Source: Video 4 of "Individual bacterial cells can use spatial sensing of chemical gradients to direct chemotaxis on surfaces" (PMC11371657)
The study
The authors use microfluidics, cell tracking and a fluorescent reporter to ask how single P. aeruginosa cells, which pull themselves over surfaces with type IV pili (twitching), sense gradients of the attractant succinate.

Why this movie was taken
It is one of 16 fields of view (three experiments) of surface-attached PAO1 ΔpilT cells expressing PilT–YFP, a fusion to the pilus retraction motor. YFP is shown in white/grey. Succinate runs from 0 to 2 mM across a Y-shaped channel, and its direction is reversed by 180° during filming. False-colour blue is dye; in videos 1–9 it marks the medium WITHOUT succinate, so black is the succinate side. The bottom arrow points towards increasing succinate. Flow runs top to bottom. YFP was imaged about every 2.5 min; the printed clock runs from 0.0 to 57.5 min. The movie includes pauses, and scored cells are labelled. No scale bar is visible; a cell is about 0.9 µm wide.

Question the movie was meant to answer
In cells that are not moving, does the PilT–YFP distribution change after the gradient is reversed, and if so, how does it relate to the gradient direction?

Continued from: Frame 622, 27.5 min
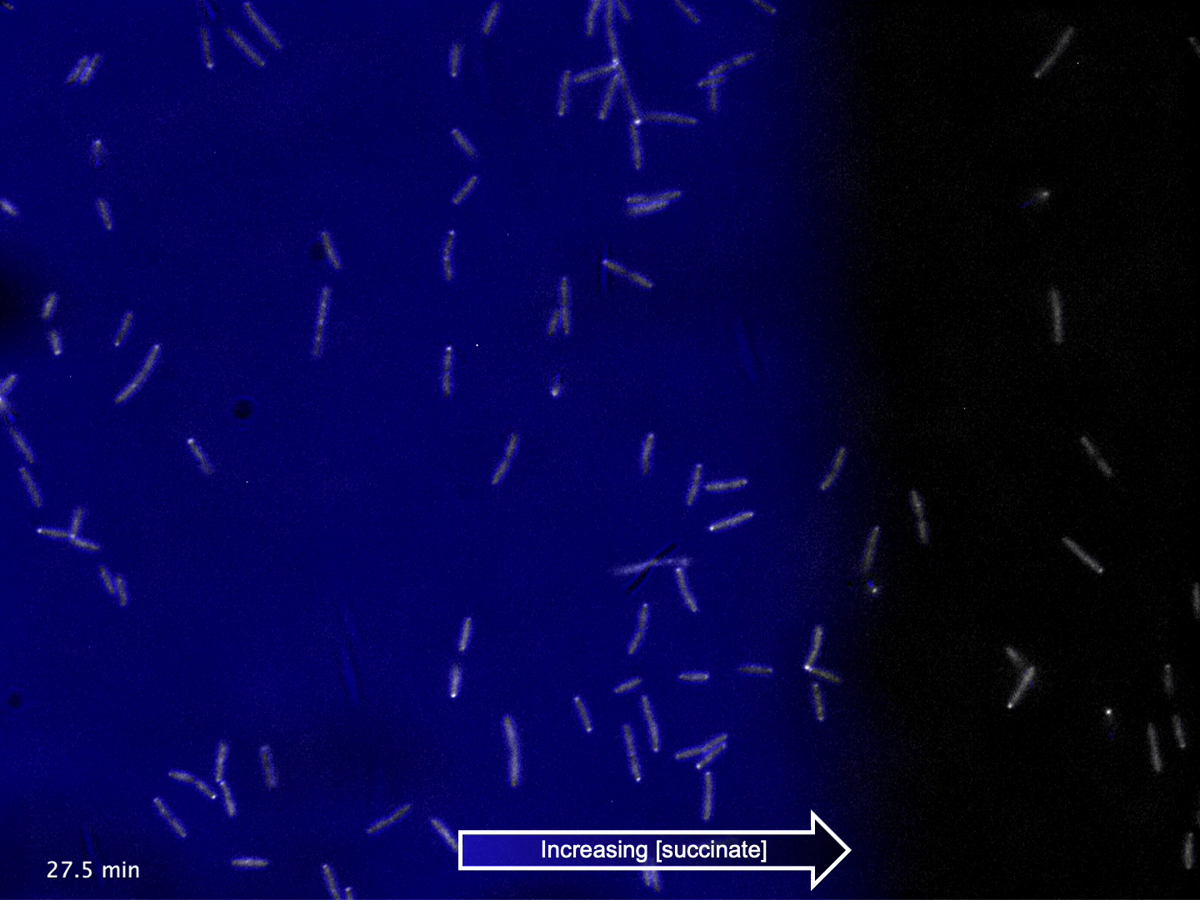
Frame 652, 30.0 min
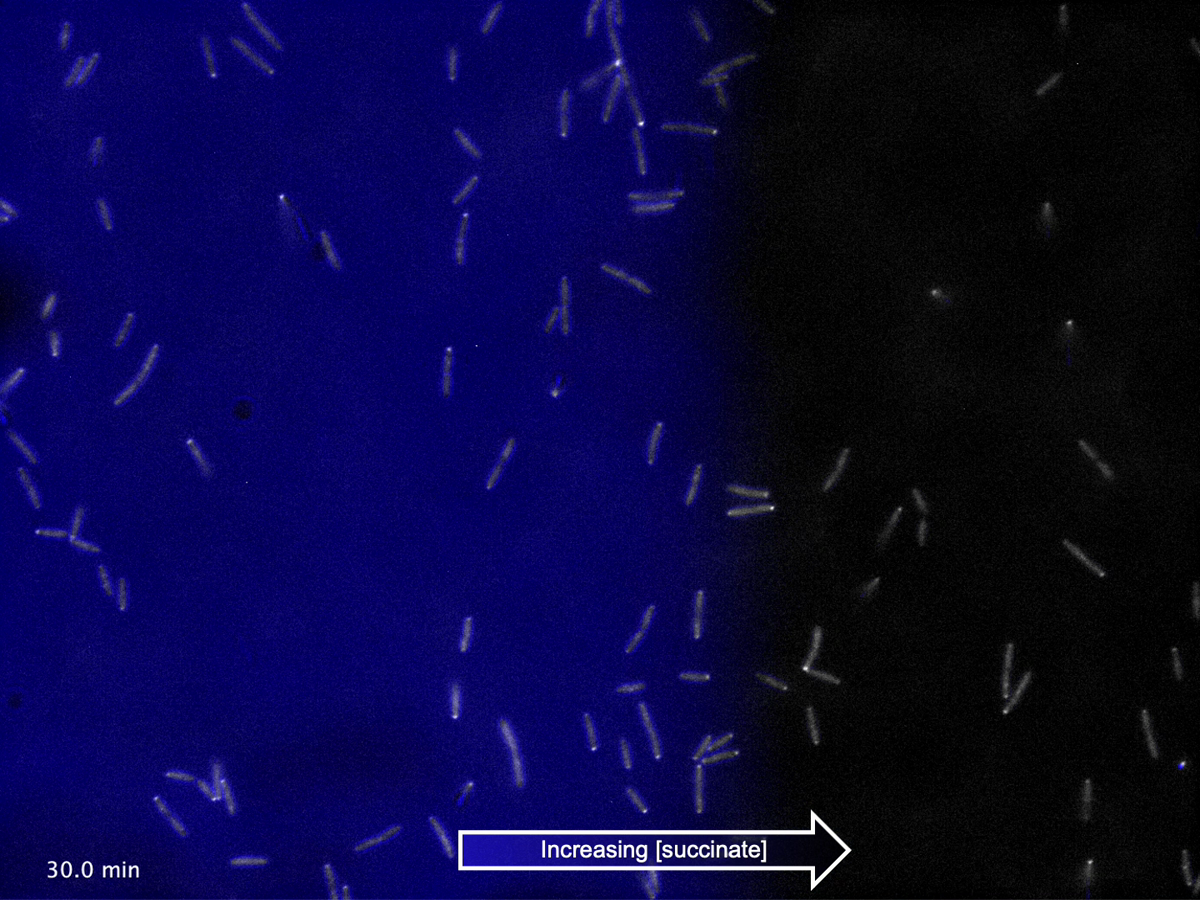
The first cells are shifting PilT toward the new succinate source, within about 2.5–5 min of the reversal. In a pair of rods beside the boundary, the lower one carried its dominant PilT–YFP focus at the pole facing away from succinate; its brightest focus is now at the opposite, up-gradient pole. It also moved nearly three cell widths that way, having led with the other pole toward the original source before 25 min, so it has probably reversed its twitching. That makes it not a clean stationary test, and a swap with its neighbour between images cannot be excluded. Scored cell 6, just downstream of the pair, has not moved, and its up-gradient pole is now nearly twice as bright as the other after the two were about equal at 22.5 min. It is the better stationary candidate.

The response is uneven: the joined V-shaped pair keeps its bright focus at the vertex, facing away from succinate.

The gradient is still settling: the boundary has moved back about fourteen cell widths (13 µm) into the dyed stream, close to its original place. Succinate therefore rose around these cells, so temporal sensing could also contribute.

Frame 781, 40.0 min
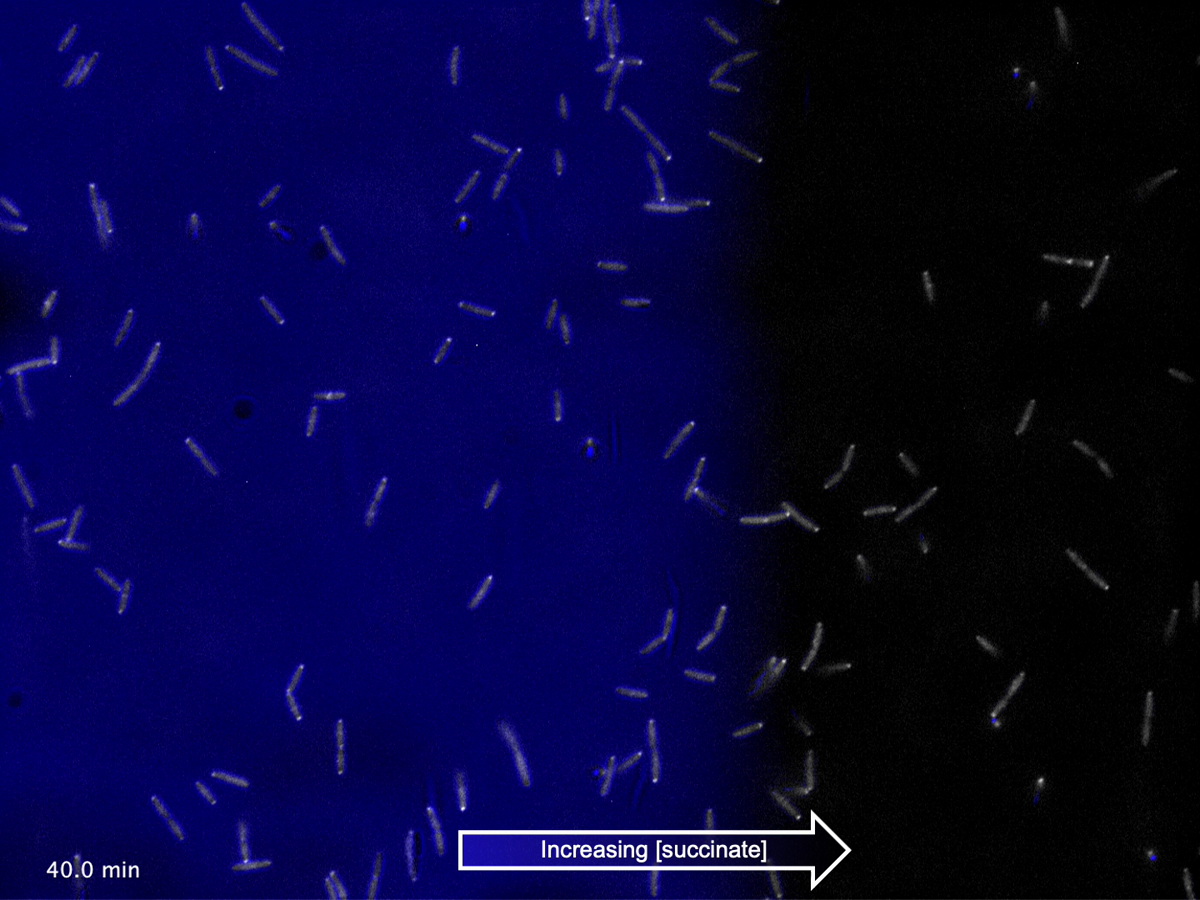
Repolarized cells now hold their new polarity while others are still shifting. The lower rod of the boundary pair keeps its brightest PilT–YFP focus at the succinate-facing pole throughout, as it advances only about two cell widths. That persistence weakens the neighbour-swap explanation and suggests a newly recruited motor is retained. By 40 min it also gains a mid-body focus almost as bright, so it is probably approaching division.

Scored cell 6 moves less than a cell width and keeps its up-gradient pole about 1.3 to 1.8 times as bright as the other. Scored cell 5, some 28 µm inside the depleted stream, also stays within about a cell width; its poles were equal at 27.5 min, and the succinate-facing one is modestly brighter in every image since, so a response is not confined to the boundary. The boundary wanders by about five cell widths, so temporal cues should be smaller than before but not absent.

The V-shaped pair separates, and its downstream daughter now shows a focus at the up-gradient pole instead of brightness at the vertex. This looks like a delayed response, but the vertex signal was shared, so some may always have belonged to its sister, and division itself can reset polarity.

A rod on the low-succinate side probably also splits into two short daughters. Elsewhere, rods appear and vanish between images, probably by detaching and reattaching in the flow, so those cells cannot be scored.

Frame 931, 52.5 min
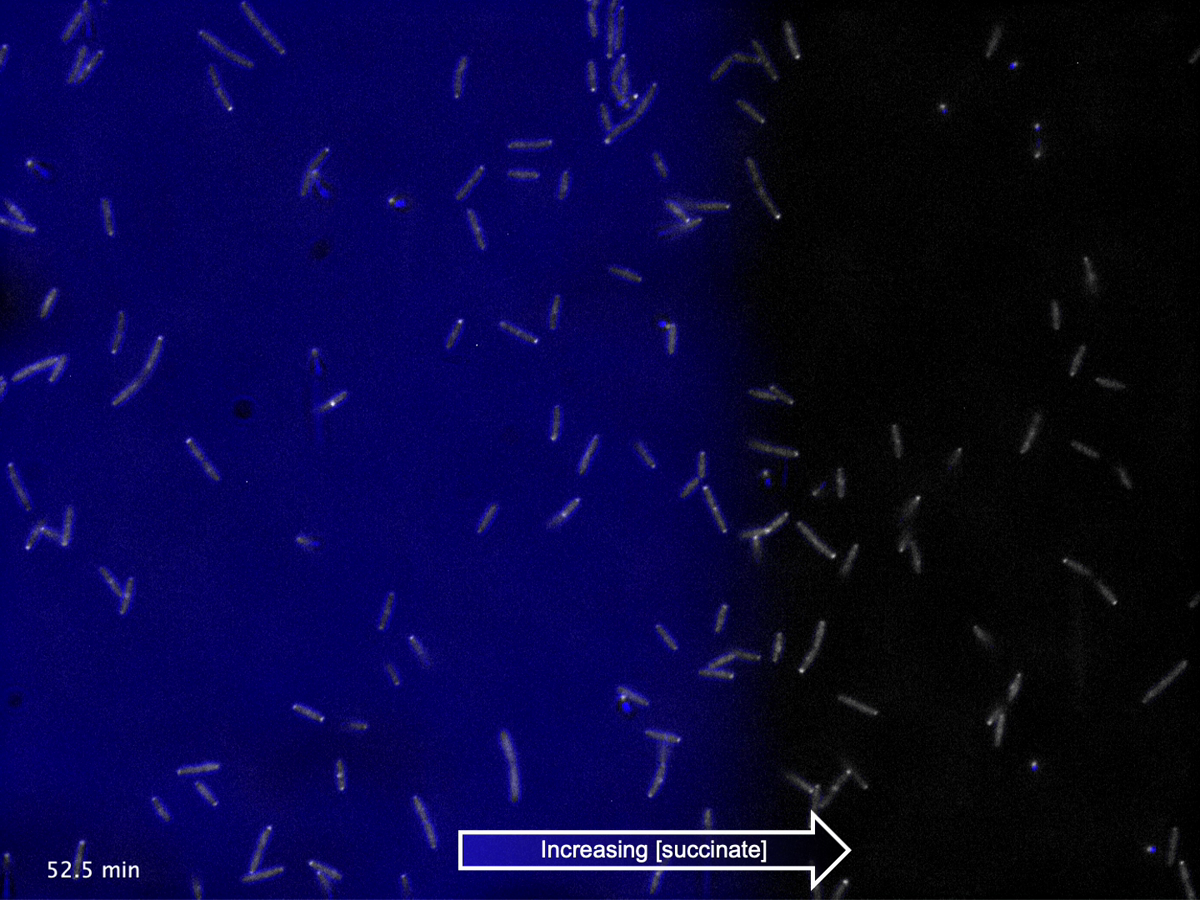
Near the boundary, PilT balance is still changing some 20–25 min after the reversal, but not always lastingly. A tilted rod on the low-succinate side settles flat by 42.5 min with its brighter pole touching a neighbour; by 47.5 min the contact has opened and its succinate-facing pole is clearly the brighter. By 52.5 min the old pole is again at least as bright, so this looks like a rod wavering between poles, with the contact also affecting what is seen.

Scored cell 5 is steadier: far inside the depleted stream, it has moved only about a cell width and still has a brighter succinate-facing pole.

The boundary pair has diverged. The upper rod slid past the other and keeps its focus at the pole nearer succinate, advancing three to four cell widths. The lower rod has stayed in place and its PilT–YFP is now brightest at mid-body, where it bends, probably as division approaches.

Reorientation is not universal. Deep in the depleted stream, a stationary rod still has its brighter focus at the pole facing away from succinate, perhaps because the gradient there is too shallow to override existing polarity.

Several bent or long rods near the boundary separate by 47.5 min. One daughter then moves more than a cell length toward succinate, across the flow, so division and twitching continue to mix with any sensing response.

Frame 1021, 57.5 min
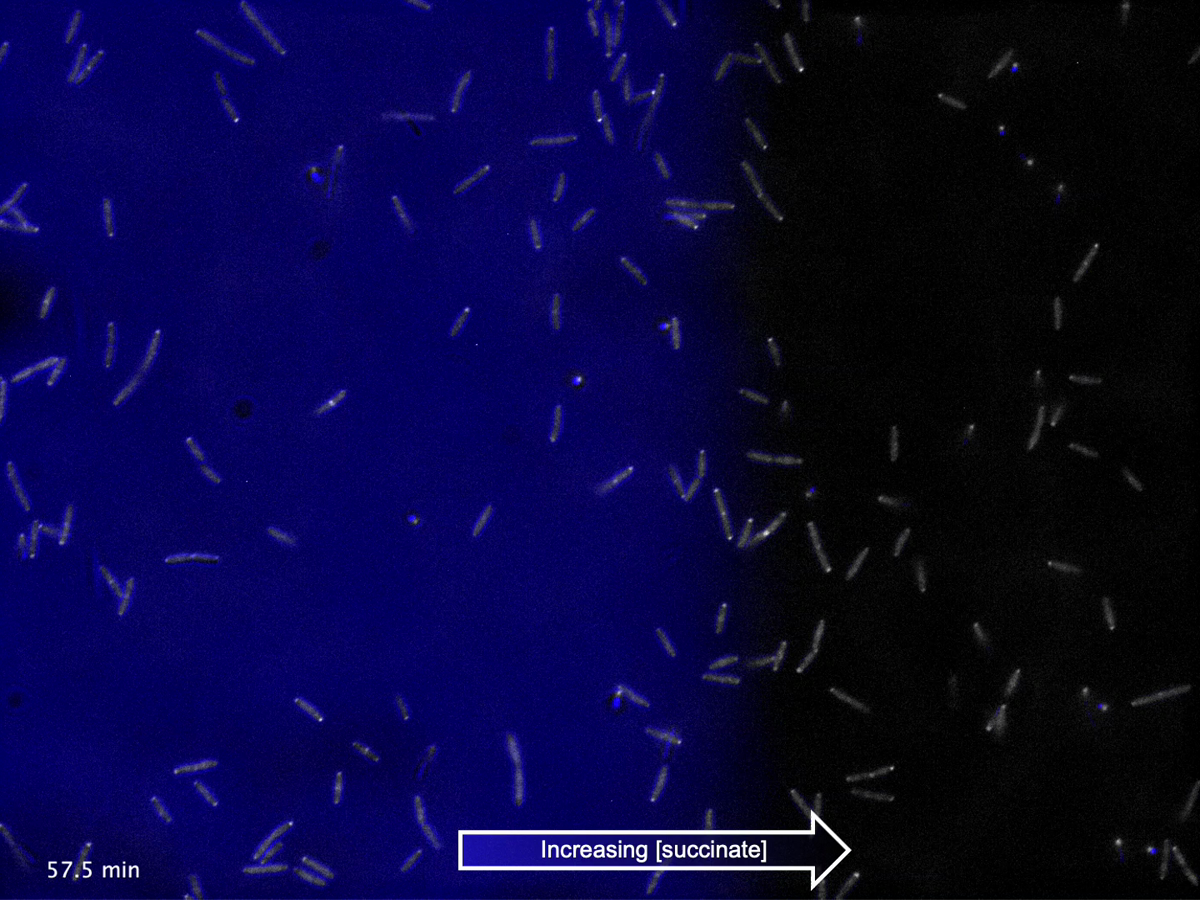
Polarity mostly persists, and the boundary holds its place, so the gradient is close to steady. On the low-succinate side, a nearly stationary rod touching a neighbour keeps its brighter PilT–YFP focus at the succinate-facing pole. Scored cell 5 moves less than a cell width, and its succinate-facing pole ends about twice as bright as the other, though a slight turn in the last image may exaggerate this. By contrast, the rod whose succinate-facing pole had brightened at 47.5 min now carries foci at both poles, so 30 min after reversal it has not committed to one.

Division still builds new poles. Two nearly stationary rods, the lower rod of the former boundary pair and one in the depleted stream, hold bright mid-body foci, probably at forming septa. Another deep rod kinks and narrows at mid-body while keeping its focus at the pole facing away from succinate. Not every bend is a division: two short cells lying end to end at the boundary come apart by 55.0 min, and the one nearer succinate shifts slightly toward it, but they were already separate cells at 50.0 min and had only met.

Overall, this field supports repolarization without much travel in some cells, over minutes to tens of minutes. Division, wavering poles and incomplete responses mean the directional bias must come from scoring many cells.

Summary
Pseudomonas aeruginosa twitches by retracting type IV pili, and PilT–YFP reports where the retraction motor gathers; in other work PilT is denser at the leading pole (PMC12632253). From 0 to 25 min succinate was high in the dye-free stream. Some rods twitched with a focus at the leading pole, and one moved against the flow by 22.5 min, which suggests that the fusion can power retraction. Others stayed nearly still and kept their focus at one pole for about ten minutes. Division mixed in throughout, from 2.5 min onward.

The boundary was moving by 25 min, the gradient had reversed by 27.5 min with the boundary about 14 µm past its old place, and it returned by 30–32.5 min, then wandered by a few micrometres. Old polarity mostly persisted at 27.5 min. By 30 min some rods near the boundary had brighter succinate-facing poles, and these held through 40 min. One of them had first twitched toward the old source and then moved the other way. Responses were uneven: another rod favoured its succinate-facing pole at 47.5 min but was bipolar by the end, and a deep rod faced away throughout.

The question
Partly. PilT–YFP shifts toward the new succinate side in some nearly stationary cells. Scored cell 6 goes from equal poles at 22.5 min to a succinate-facing pole nearly twice as bright at 30 min, and keeps that bias to 40 min with less than a cell width of travel. Cell 5, about 28 µm inside the depleted stream, shows a smaller bias from 30 min that lasts to the end. Cell 4 shifts too, but while twitching up-gradient; cell 1, labelled incorrect, brightens weakly and intermittently at the pole facing away.

The authors' labels give five correct and two incorrect, which could arise by chance. Across five fields (Supplementary Videos 1, 4, 5, 7 and 10) they mark 41 of 46 cells as correct, which is not easily explained that way, but the labels cover only cells the authors scored as repolarizing. Tilt, slight movement and the shifting boundary confuse the response; five of the seven scored cells parted from a sister within about ten minutes of the reversal, and this field has no unreversed control after 25 min.

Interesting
PilT–YFP gathers at mid-body before separation (12.5 min) and in rods that are probably nearing division (40–57.5 min). Other parts of the pilus machinery are recruited to future division sites in this species (PMC5285504), so the motor may join them and set each daughter's polarity. I am fairly sure of the pattern, less so of the cause, since two poles overlap at a hinge. Imaging PilT–YFP with FtsZ and a membrane dye would test it.

Cells keep dividing in the depleted stream after reversal. Growth may be using other nutrients or stored reserves, so polarity changes need not reflect starvation. I am sure of the divisions, unsure of the fuel. Comparing growth rates with and without succinate in the same medium would help.

Cells in contact show bright foci where they touch (25.0 and 30.0 min), and one rod's brighter pole switched as its contact opened (45–47.5 min). Contact might stabilize polar PilT, but overlapping poles or chance could equally explain it, so my confidence is low. Tracking foci before and after contacts between unrelated cells, including pilus-less mutants, would separate these.

